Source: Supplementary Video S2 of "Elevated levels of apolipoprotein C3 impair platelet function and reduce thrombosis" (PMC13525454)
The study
The authors expose human or mouse platelets to apoC3, a protein carried on triglyceride-rich lipoproteins, and test platelet function in vitro and in a mouse thrombosis model.

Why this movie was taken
It is the in vivo test. Wildtype C57BL/6 recipient mice received donor platelets primed in vitro with PBS (control) or 25 µg/mL apoC3, making up about 25% of circulating platelets. In anaesthetised mice the small intestine was exteriorised and 1 M FeCl3 was applied on filter paper to mesenteric arterioles, which were filmed by intravital microscopy. Donor and recipient platelets were both labelled with fluorescent anti-GPIbβ (X488), shown in white, so the two populations cannot be told apart. Top panel: PBS; bottom panel: apoC3. The printed clock (min:s) runs from 00:00 to 39:59; whether 00:00 is the moment of FeCl3 application is not stated. No scale bar is visible in the first and last frames.

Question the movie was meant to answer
How do labelled platelets behave in the arteriole over time after FeCl3 injury, and does this differ between the PBS and apoC3 panels?

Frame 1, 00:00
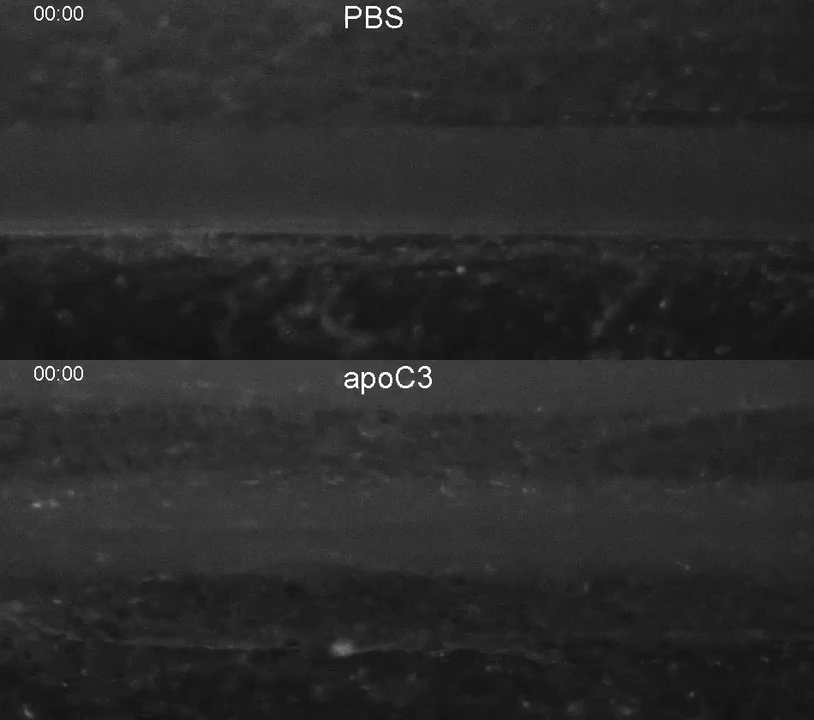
Each panel shows a mesenteric arteriole, a muscular tube lined by endothelium that normally keeps platelets quiescent with nitric oxide, prostacyclin and CD39, while flowing red cells push the platelets toward the wall. The antibody labels GPIbβ, part of the GPIb-IX-V receptor that catches von Willebrand factor under arterial shear, so the signal reports where platelets are, not whether they are activated. In other work, FeCl3 damages endothelium and red cells by oxidative and chemical injury, and platelets then adhere, release ADP and thromboxane, and bind each other through integrin αIIbβ3 while thrombin and fibrin stabilise the mass. The experiment asks whether priming about a quarter of the circulating platelets with apoC3 changes that response.

At present neither arteriole holds a thrombus. Both lumens carry an even, faint signal with no clumps, as expected if labelled platelets are streaming too fast to resolve individually. In the apoC3 vessel, a few bright flecks lie near one margin of the lumen, possibly single platelets or small groups already touching the wall; the brightest body lies outside the lumen, as does the bright spot in the PBS tissue. Whether injury has already begun is unknown, and these are different vessels, so the small baseline differences say little about apoC3.

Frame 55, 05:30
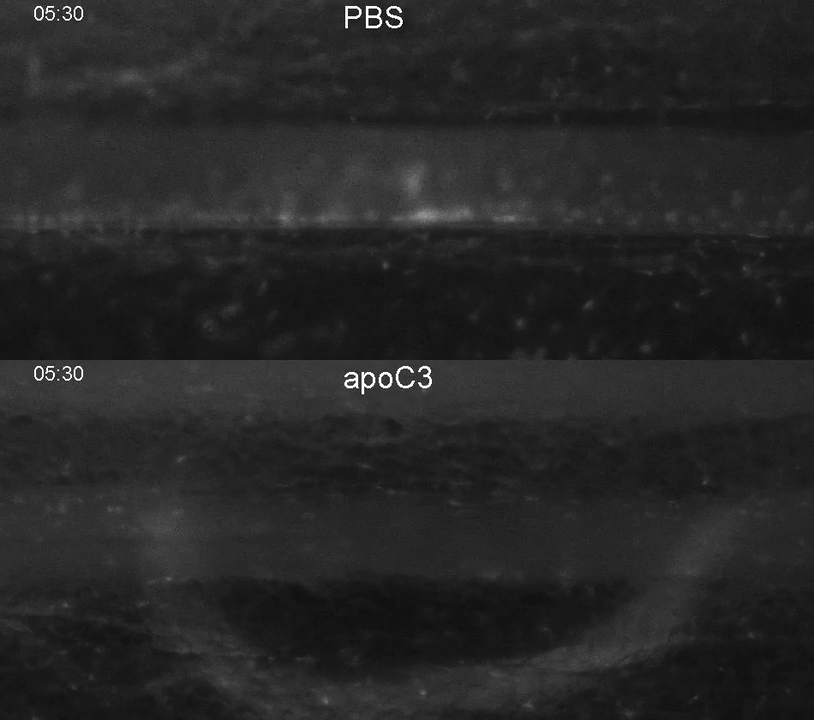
Platelets in the PBS arteriole have begun to adhere, while the apoC3 arteriole shows no comparable build-up. By 01:00, labelled patches line one PBS wall, and small foci then dot the same wall well beyond them. The main patch persists and becomes most compact at 04:30; by 05:30 it is flatter, with a separate hazy cluster in the lumen, so this is not steady growth. The cluster could be a loosely held aggregate, one being shed, or platelets on another part of the wall. Capture through GPIb-von Willebrand factor and αIIbβ3 bonding probably sustain the patches, with flow limiting weakly bonded platelets.

A diffuse arc crosses both vessels and tissue at 00:30, before any adhesion, fading within about a minute in the PBS panel but lingering in the apoC3 panel. It is probably the edge of the FeCl3-exposed area rather than a thrombus, suggesting treatment between 00:00 and 00:30. It encloses about three lumen widths of the PBS vessel and six of the apoC3 vessel, so a shorter treated stretch does not explain the apoC3 lag. The apoC3 lumen gains only scattered flecks, but that does not show apoC3 is protective: injury depth, focus or iron quenching could differ.

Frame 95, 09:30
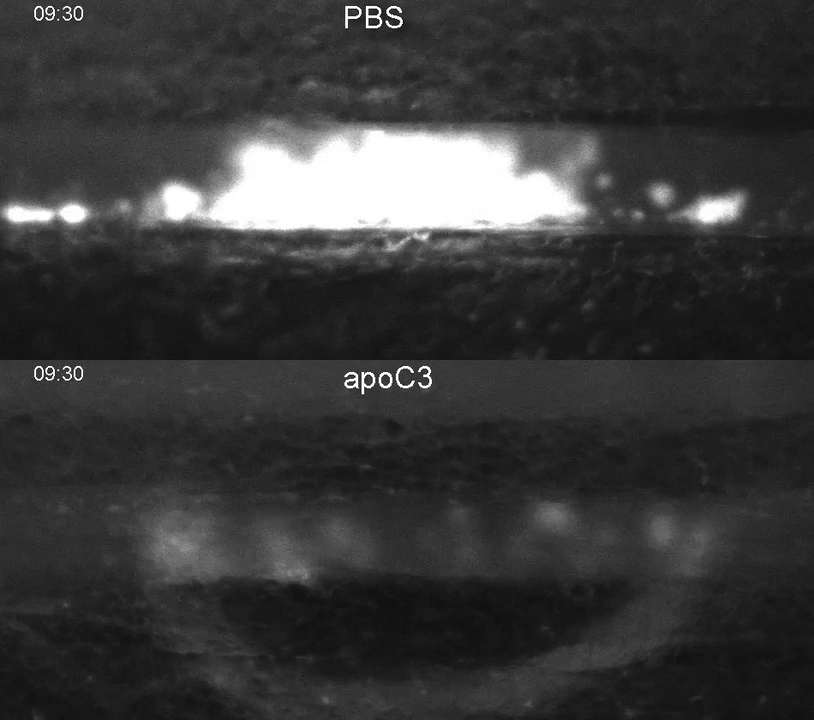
Platelet accumulation in the PBS arteriole has shifted from tentative adhesion to rapid thrombus growth. Until 06:30 it holds only small clusters; by 07:30 several separate aggregates have seeded along the injured stretch, and by 09:30 they have enlarged and merged into a mass reaching almost to the opposite wall. Most of this growth starts from new foci rather than the first patch. The acceleration fits positive feedback, probably through ADP, thromboxane and thrombin activating αIIbβ3 on arriving platelets. Satellite aggregates grow on either side. The signal is saturated, so neither density nor complete occlusion can be judged.

The hazy PBS cluster noted at 05:30 stayed in place to 06:30, so it was probably attached to another part of the wall, not being shed.

The apoC3 vessel now responds too, later: a wall focus at 07:30, then several hazy aggregates by 09:30. They lie between the arc's limbs, supporting its reading as the FeCl3 boundary.

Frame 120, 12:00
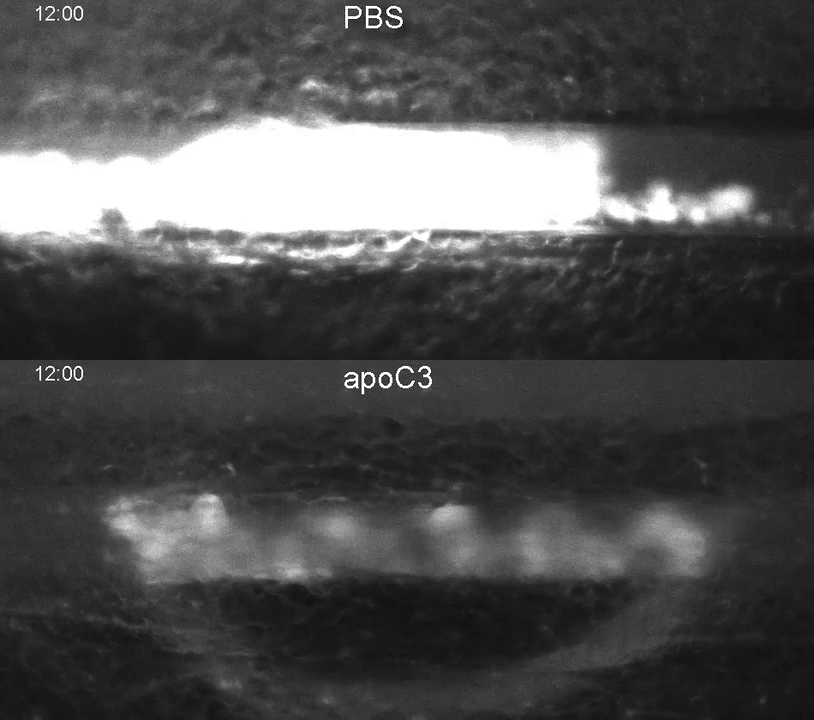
The PBS thrombus now bridges the arteriole from wall to wall in this view, and it is spreading along the vessel. Its upper contour fills in by about 11:00. On one side, wall-attached satellites enlarge, touch the main mass and fuse with it by 11:30, carrying the thrombus more than two lumen widths past where the faded FeCl3 arc had crossed. On the other, it ends in a steep face close to the arc's former limb, with smaller aggregates growing beyond it. The arc is therefore not a strict limit: platelets probably also adhere to less injured wall once agonists build up. Continued growth implies that platelets are still being delivered, so flow has probably not stopped completely, although the saturated projection cannot show a remaining channel.

The apoC3 arteriole has moved from separate foci to a nearly continuous, uneven platelet layer spanning the lumen's visible width and ending near the arc's limbs. Its brightest wall foci keep their places as the layer fills between them, which suggests anchored sites. This weakens the early impression of a poor response; its dimmer, hazier signal could reflect focus, quenching or looser packing, so brightness cannot rank the thrombi.

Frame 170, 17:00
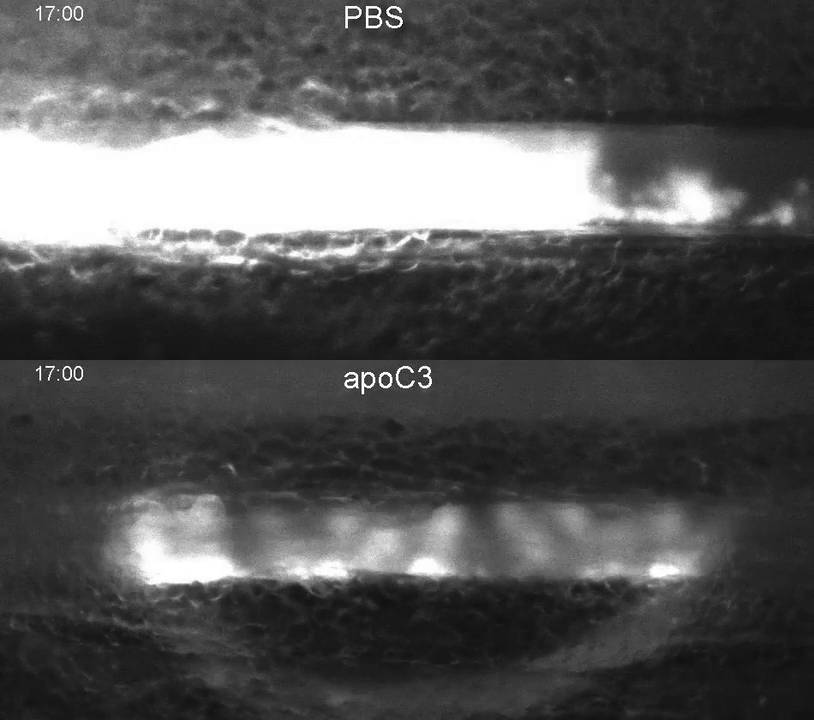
The PBS thrombus is consolidating while the apoC3 thrombus keeps building and losing platelets. In the PBS arteriole, the shallower stretch fills nearly to the opposite wall by 13:30, probably by further platelet capture and fusion. The mass then persists, although its margin sinks and refills modestly; overall brightness varies too, so not all of this need be platelet turnover. Its steep face barely advances, while the wall aggregates beyond it enlarge, change shape and gain new neighbours from 15:00. Saturation would hide turnover inside the mass.

In the apoC3 arteriole, platelets pile up at one end of the injured stretch by 13:30 and spread outward past the arc's limb by 14:30. They then extend inward to about mid-vessel at 15:30, but by 16:30 that extension has gone and the dense end itself has thinned, leaving deposits on the adjacent wall. By 17:00 refilling has barely begun. Such reversals suggest loosely bonded platelets being shed or displaced by continuing flow, over a thin layer held at the wall; no embolus is seen leaving, and focus could contribute. The layer I called nearly continuous at 12:00 was therefore not a consolidated plug.

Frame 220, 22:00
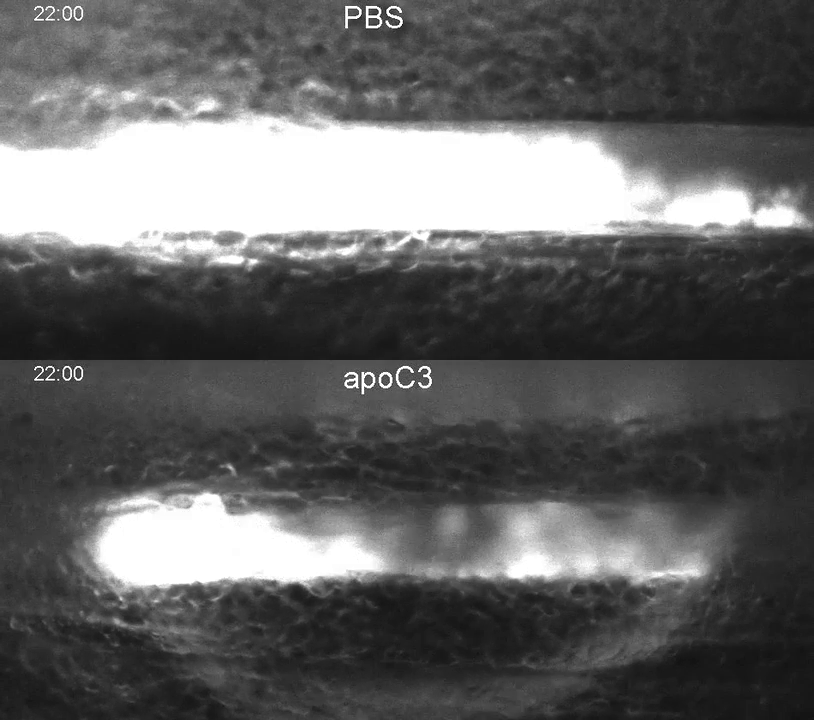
The apoC3 thrombus is cycling through growth and loss, while the PBS thrombus stays largely intact and is remodelled at its edges. In the apoC3 arteriole, a hazy sheet at 17:30 recedes by 18:30, then dense platelets build from one end of the injured stretch until 20:00-20:30. At 21:00 even this dense end is thinned, yet by 22:00 a larger mass tapers inward along the wall. The adjacent tissue stays similarly sharp, so defocus is an unlikely explanation, which strengthens the case for shedding. Between these losses, label in mid-lumen shifts gradually away from the dense end while wall foci stay put. Flow probably runs that way, dragging loose aggregates past anchored ones. Rapid rebuilding means that flow still delivers platelets. Wall-held platelets are probably rich in thrombin and activated αIIbβ3, while the newer layers lack enough fibrin or contraction to resist shear.

In the PBS arteriole, the steep face advances slightly and becomes rounded, and the satellites beyond it compact and nearly join it. At the shallower end, the mass draws back from the opposite wall by 21:00 and partly refills by 22:00, probably through surface loss and recapture. The PBS mass appears more stable, but saturation hides its interior, and one vessel per condition cannot attribute this to apoC3.

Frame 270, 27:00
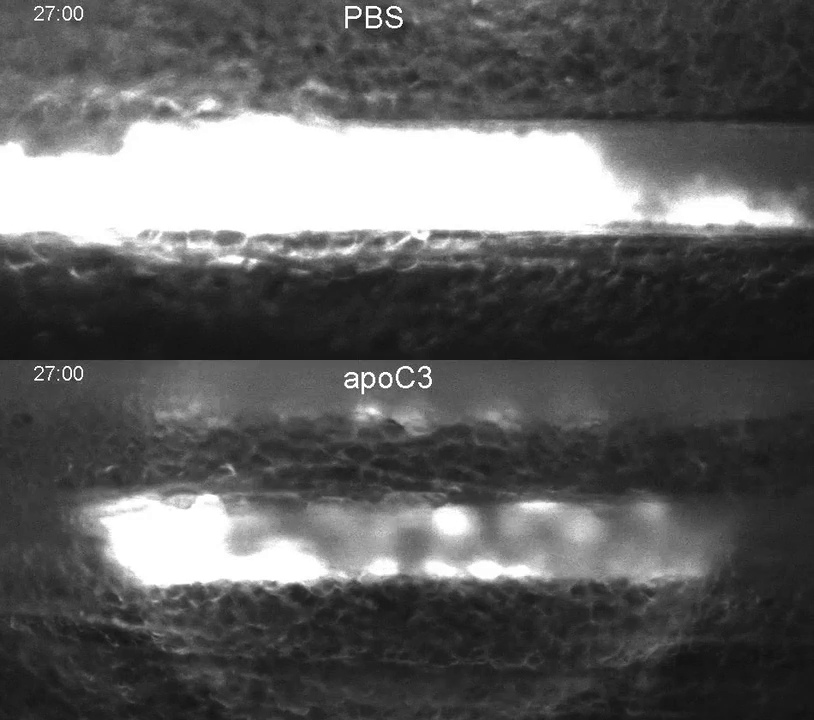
The apoC3 thrombus goes through two more rounds of loss and rebuilding, and this time a piece is seen coming away. At 22:30 a cleft separates the inward extension from the dense end. A loose mass then lies progressively farther along, almost two lumen widths on by 23:30, where it rests against the mid-vessel wall; it flattens at 24:00 and is gone by 24:30. With frames 30 seconds apart, new capture could mimic some of this movement, but the sequence fits a detached aggregate dragged slowly along the wall, far slower than free-flowing blood. Its course, like the earlier drift, suggests that the dense end is upstream. Platelets then extend from that end across more than half of the injured stretch by 26:00, but by 26:30 much is lost, leaving by 27:00 the base, a low tapering foot and scattered wall deposits. Shear probably breaks weak αIIbβ3-linked layers faster than fibrin can reinforce them. Label also gathers along a neighbouring band, faintly at about 22:00-23:00 and clearly by 25:00, possibly a paired venule.

The PBS thrombus persists, but its shallow end dips, partly refills and is notched again by 27:00, consistent with surface turnover. Its steep face becomes sloped, and the satellites merge into a lower deposit.

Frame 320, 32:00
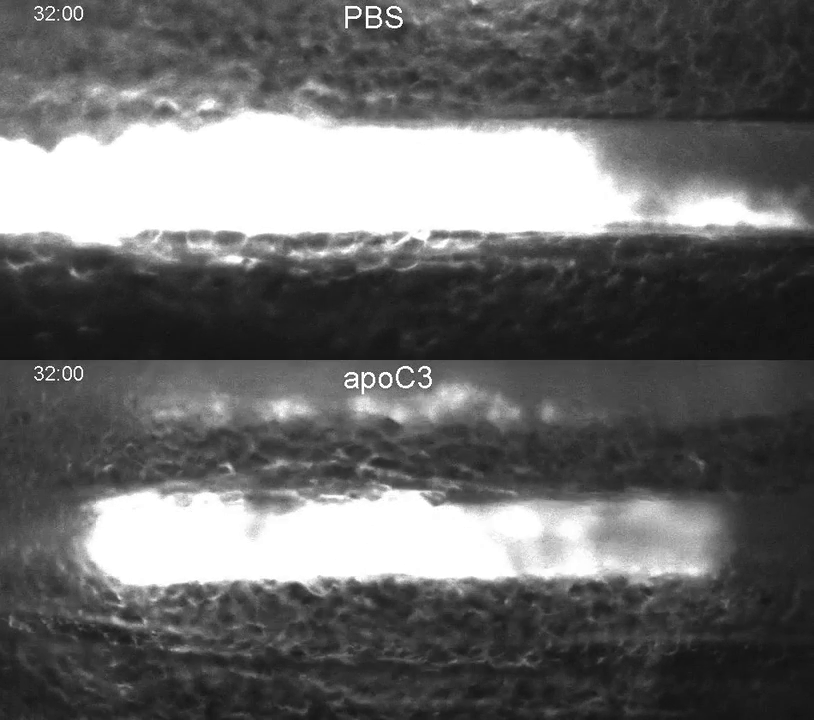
The apoC3 arteriole loses and rebuilds its thrombus on a cycle of two to three minutes, with each dense mass larger than the last. Platelets fill mid-vessel by 28:00, are cleft at 28:30 and mostly gone by 29:00, when the base is thin too. A wall-to-wall mass covers over half of the injured stretch at 30:00 and also reaches outward past the arc. By 31:00 it is hollowed out and the outward part withdrawn, leaving deposits along both walls with a dimmer lumen between them, and by 32:00 a mass refills about two-thirds of the stretch. What survives each loss is wall-bound rather than a solid base. Retained wall platelets probably present activated αIIbβ3, ADP and thrombin, seeding each rapid regrowth, which requires continued platelet delivery. Whether this plug will hold is unknown.

Beside it, aggregates enlarge and rearrange along the neighbouring band, supporting its reading as a second vessel in which platelets now adhere.

The PBS thrombus refills its notched shallow end by 29:30, with a scalloped margin, while the sloped face and low deposit barely change. That fits local surface turnover on a retained mass.

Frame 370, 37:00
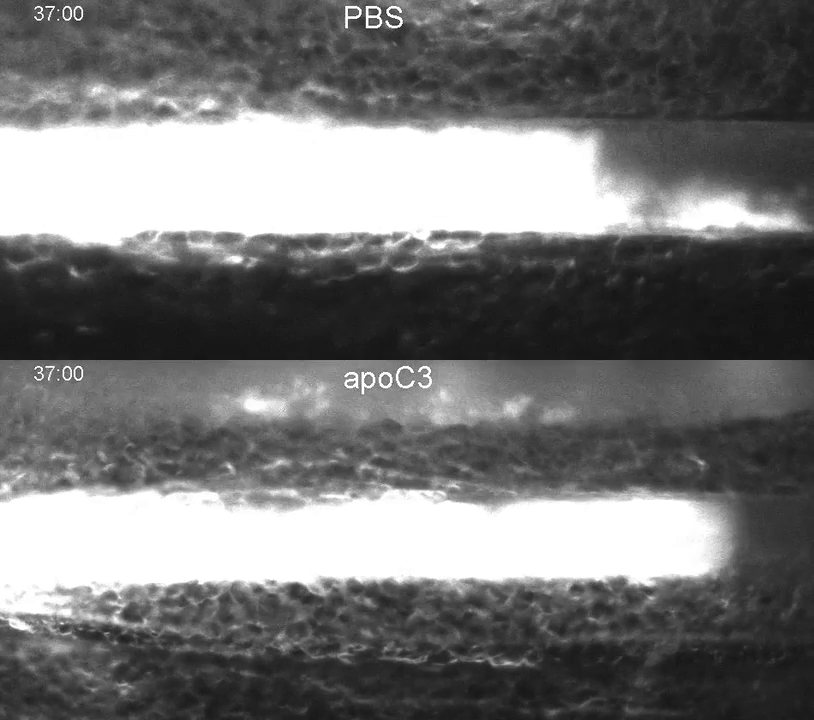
The apoC3 arteriole, after one more collapse, now fills with platelets along the whole injured stretch for the first time. At 33:00 clefts divide the mass into blocks; at 33:30 the lumen is hollowed again, leaving a tapered base and wall deposits, and it largely refills by 34:30. Clefts persist at 36:00 but have closed by 37:00. Meanwhile the dense end advances outward, slowly at first, then quickly after 35:30 until it leaves the view. Because the loose aggregates drifted the other way, this is probably upstream growth, with platelets piling up as flow slows and ADP, thromboxane and thrombin are washed out less. Shorter outward extensions at 14:30, 30:00 and 32:30 were lost again, so this one may also prove temporary. The other end still stops close to the arc, so injury helps set where platelets hold but does not confine them. This looks like approaching occlusion, but saturation could hide a channel, and only persistence would show stability.

The PBS thrombus gradually fills its scalloped shallow end, and its sloped face steepens by 37:00, consistent with modest platelet addition to a retained mass.

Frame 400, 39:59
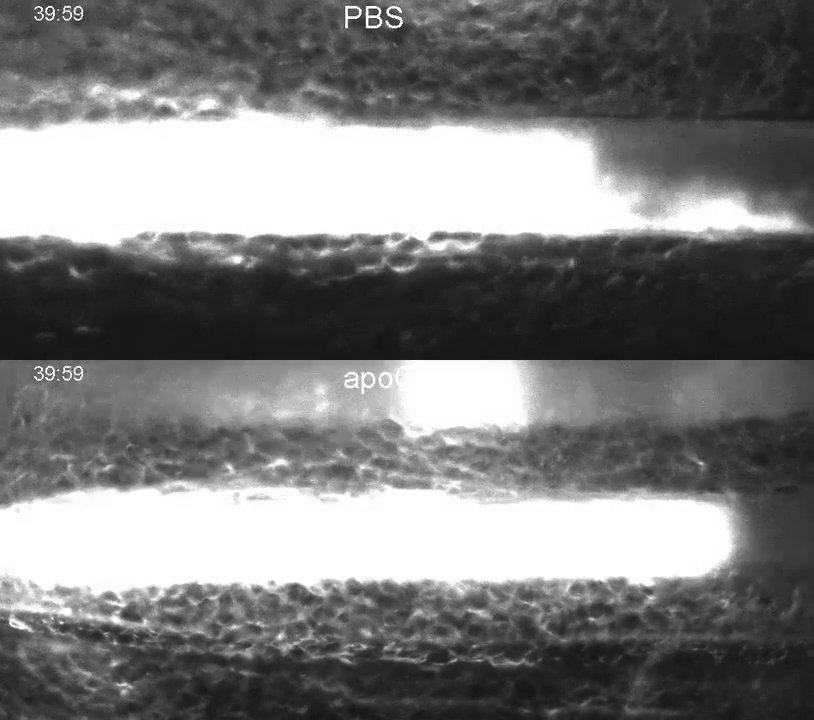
The apoC3 thrombus loses platelets once more and then rebuilds into the longest mass seen here, so the filling at 37:00 was not yet stable occlusion. By 37:30 the outward extension has vanished and a cleft has opened near the opposite end. Platelets close the cleft by 38:30 and regrow the extension beyond the view by 39:00; the mass then holds to 39:59. The drift of earlier aggregates still favours upstream growth, but residual or reversed flow could have displaced the extension. More of the mass survives this loss than survived any earlier one, so successive cycles have left a growing remnant. αIIbβ3 bonding and fibrin may finally be stabilising the mass, but one quiet minute cannot prove it.

A sharply bounded, label-rich body enlarges from 37:30 within the neighbouring band that had been gathering aggregates, probably a thrombus in that second vessel.

The PBS thrombus barely changes. Overall, platelets accumulate later and less stably in the apoC3 arteriole. Reduced thrombus stability after apoC3 priming could explain this, but so could injury depth or flow, and one vessel each cannot separate them.

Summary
Circulating platelets patrol a vessel wall that healthy endothelium keeps non-adhesive. In other work, FeCl3 strips endothelium through oxidative and probably red-cell-dependent injury (PMC4116643); GPIb–von Willebrand factor capture, αIIbβ3 bonding, ADP, thromboxane and thrombin then build a thrombus against shear. GPIbβ label here reports platelet location, not activation.

Neither arteriole holds a thrombus at 00:00. An arc, probably the FeCl3 boundary, marks both at 00:30. In the PBS vessel, platelets line one wall by 01:00, seed several foci by 07:30 and merge into a large mass by 09:30. This bridges the visible lumen by about 11:00–12:00, then persists with edge turnover to 39:59. In the apoC3 vessel, clear aggregates appear only at 07:30–09:30 and a hazy layer spans the lumen at 12:00. Platelets then repeatedly accumulate and disappear, with losses at 16:30, 21:00, 26:30, 29:00, 31:00, 33:30 and 37:30. Later masses are larger and leave more behind, and the last holds from 39:00 to 39:59. At 22:30–24:00 an extension separates from the dense end and moves along the wall, supporting shedding.

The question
The movie answers this partly. It clearly shows how platelets behave: early, largely retained growth with PBS, and later, unstable growth with apoC3. The 09:30 frames show the delay best; 22:00 and 32:00 show incomplete apoC3 filling beside a retained PBS mass, while 26:00–26:30 and 30:30–31:00 show the losses. By 39:59 both vessels hold large thrombi, so apoC3 priming did not prevent thrombosis. Slower accumulation and weaker stability would fit an inhibitory effect of apoC3. In the paper's companion movie, apoC3 platelets adhere in numbers similar to PBS but spread less, staying compact and spiky; other work finds that apoC3 inhibits platelet activation and thrombus formation under flow (PMC12468529). The arc encloses a longer stretch of the apoC3 vessel, so a shorter treated stretch does not explain its lag. Still, one vessel per condition cannot separate apoC3 from injury depth, vessel size or flow, and only about a quarter of platelets were primed. Saturation and the lack of a flow readout prevent judging density or true occlusion.

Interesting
First, the apoC3 thrombus often collapses within 30 to 60 seconds and regrows within one to two minutes, around wall foci that keep their places. Outer platelets may bond weakly while retained wall platelets reseed growth. Mice with defective β3 phosphorylation form loose thrombi that wash away after FeCl3 (PMC5576334), so impaired integrin outside-in signalling is a plausible cause. I am confident of the cycling, less of the mechanism. Fibrin and P-selectin labels, with measured flow, could test it; separately labelled donors would show whether primed platelets are preferentially lost.

Second, mid-lumen aggregates in the apoC3 vessel drift consistently away from the dense end between about 13:00 and 27:00, while wall foci and tissue stay still. This probably reveals flow direction and makes the outgrowth past the arc at the dense end (14:30, 37:00, 39:59) upstream growth. The PBS thrombus also outgrows the arc on one side and stops near it on the other. Tracer beads and an endothelial damage marker would test this.

Third, platelet label gathers in a neighbouring band, faintly from about 22:00–23:00 and clearly by 25:00, and a sharply bounded body enlarges there from 37:30. This is probably delayed thrombosis in another vessel, perhaps a venule, through FeCl3 spread or altered flow. I am moderately sure; vessel-wall labelling and local flow measurements could distinguish these.

